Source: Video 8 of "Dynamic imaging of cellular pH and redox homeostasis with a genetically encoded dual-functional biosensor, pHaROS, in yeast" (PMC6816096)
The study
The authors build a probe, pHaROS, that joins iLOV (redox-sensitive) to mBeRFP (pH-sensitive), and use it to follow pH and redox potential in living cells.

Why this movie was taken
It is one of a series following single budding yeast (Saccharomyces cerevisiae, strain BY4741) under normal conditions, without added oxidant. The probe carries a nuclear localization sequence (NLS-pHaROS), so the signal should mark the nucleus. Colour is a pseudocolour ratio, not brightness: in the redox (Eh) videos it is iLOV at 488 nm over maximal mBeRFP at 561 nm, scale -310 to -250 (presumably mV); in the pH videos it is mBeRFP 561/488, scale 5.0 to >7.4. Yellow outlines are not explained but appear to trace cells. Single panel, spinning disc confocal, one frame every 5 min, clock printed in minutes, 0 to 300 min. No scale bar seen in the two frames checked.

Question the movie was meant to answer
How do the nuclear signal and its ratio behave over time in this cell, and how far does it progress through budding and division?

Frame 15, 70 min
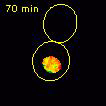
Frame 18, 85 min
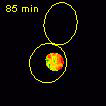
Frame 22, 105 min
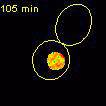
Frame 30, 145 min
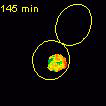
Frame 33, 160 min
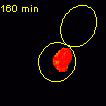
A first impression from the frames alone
Nuclear entry is delayed about two hours after the bud nears full size. Seen: the bud reaches about the mother's size by 70-75 min, yet nuclear signal appears in it only at about 195 min (a speck at 190 min in the paired recording, per the notes). Known: a large-budded cell with one undivided nucleus is the classic appearance of a G2/M or metaphase arrest. Inference: in a recording described as normal conditions, this points to a checkpoint (spindle or DNA damage), light damage or a spindle-positioning fault, so any ratio average from this cell describes an arrested cell rather than a normal cycle.

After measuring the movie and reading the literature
One yeast nucleus enters its bud very late
In one yeast cell the nucleus enters the bud about 155-190 min after budding begins, against 65 min in the paper's one normal example, but the stated two-hour wait beside a full-sized bud relies on a drawn outline that runs ahead of the real bud, and the authors already show this cell as one that cannot finish mitosis.

No test of cause could be run: these files hold no spindle or DNA marker, no light-dose series, no dark control and no z-stack. What follows is one cell, seen in two channels.

Its nucleus stays in the mother until about 190 min. A 36-pixel spot appears in the bud at 195 min, and the paired pH movie agrees, with a speck at 190 min. DIC places bud emergence at about 5-35 min on the movie clock, giving 155-190 min from bud to nuclear entry. The paper's one normal example takes 65 min. The late entry is real.

The stated wait is not. "Full size by 70-75 min" is read from a drawn outline that is copied unchanged over runs of frames. DIC of the same cell in Fig. S13C shows a bud of about 1.4 um at 30' and 2.6 um at 60', reaching mother length at 90-120' while narrower and still growing. With a 5-min label offset the wait is about 65-100 min. These sizes were read by eye and DIC focus could affect them. In a second cell, outline and DIC agree, so the mismatch is 1 of 2 and I do not generalise it.

Filling is slow too. The bud lobe takes about 30 min to reach half the mother nucleus's area, against about 5 min in the normal cell. A persisting bridge is only suggested: the lobes are joined in some late pH frames, apart in others, and apart in most Eh frames.

A G2/M delay is the natural inference; metaphase arrest is not shown. Light stress is possible, since two colours were used every 5 min and yeast tolerate a limited dose, yet the normal cell divided on time. DNA-damage arrests can end in faulty mitosis, but with a different nuclear pattern. A neighbour's signal fades in the montage, so focus or bleaching is not excluded in the field, though the followed nucleus remains visible.

The paper already has the main point. It labels this movie a cell that "cannot finish mitosis", plots it in Fig. S13C, and leaves checkpoint failure open. Its statistics use only cells with a 105-min budding length, so by that rule this cell does not enter the averages, contrary to the first reader's concern. What is left as new is a delay figure and an outline mismatch for one cell.

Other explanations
Causes overlap, so figures are not exclusive; none was tested.
1. Light damage, as a contributor, about 40%. For: 488+561 nm every 5 min; yeast have a tolerable light dose per cycle; blue light makes H2O2 (PMC5376668, abstract). Against: the one normal cell divided on time; the authors report 105-min cells; dose is unknown.
2. Slow growth, medium or ConA, about 25%. For: the DIC bud takes 95-125 min to reach mother length. Against: entry lags even that by 65-100 min.
3. DNA-damage checkpoint, about 20%. For: long G2/M arrests followed by aberrant mitoses. Against: there most of the genome moves to the bud; here the nucleus stays in the mother and later splits near-equally.
4. Spindle-assembly or position fault, about 15%. For: undivided nucleus. Against: no spindle marker; no division seen within the mother.
5. Out-of-focus daughter nucleus, about 5%. For: no z-stack and a fading neighbour. Against: both channels and the merge show an empty bud at 180'.
6. Outline artefact: explains the inflated 'two hours', not the late entry.

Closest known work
PMC6816096 (opened): the same cell, already called abnormal in mitosis. What is left: a delay figure and the outline/DIC mismatch, both for 1 cell. 
PMC13726689 (opened, passages): nearest independent result. WT nuclei reach the neck and divide 5-10 min later; long G2/M arrests precede aberrant mitoses. Differs: DNA damage, histone marker, many cells; most DNA enters the bud. 
PMC7718758 (opened, passages): excitation light slows yeast growth above a dose per cycle. Differs: growth rate, not nuclear division. 
PMC8627559 (opened, passages): the nucleus is inherited when buds are nearly maximal in size, so a large bud before entry is not itself abnormal. 
PMC4558037, PMC7876276, PMC5376668 (abstracts only): Swe1 and haspin G2/M delays; light-made H2O2.

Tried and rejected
Hole-filling segmentation failed because of gaps in outlines; replaced. Outline as bud size: rejected for this cell, but it agreed with DIC in the Video 3 cell, so the general warning in my first draft is withdrawn. Nuclear swelling before entry (209 to about 375 px): not claimed, as mask area follows display redness (r=0.72). Persisting bridge: downgraded, intermittent. Near-equal filling 'an hour late': dropped, as the control does not reach equality either. The wait was corrected from 70-105 to 65-100 min for the 5-min label offset.

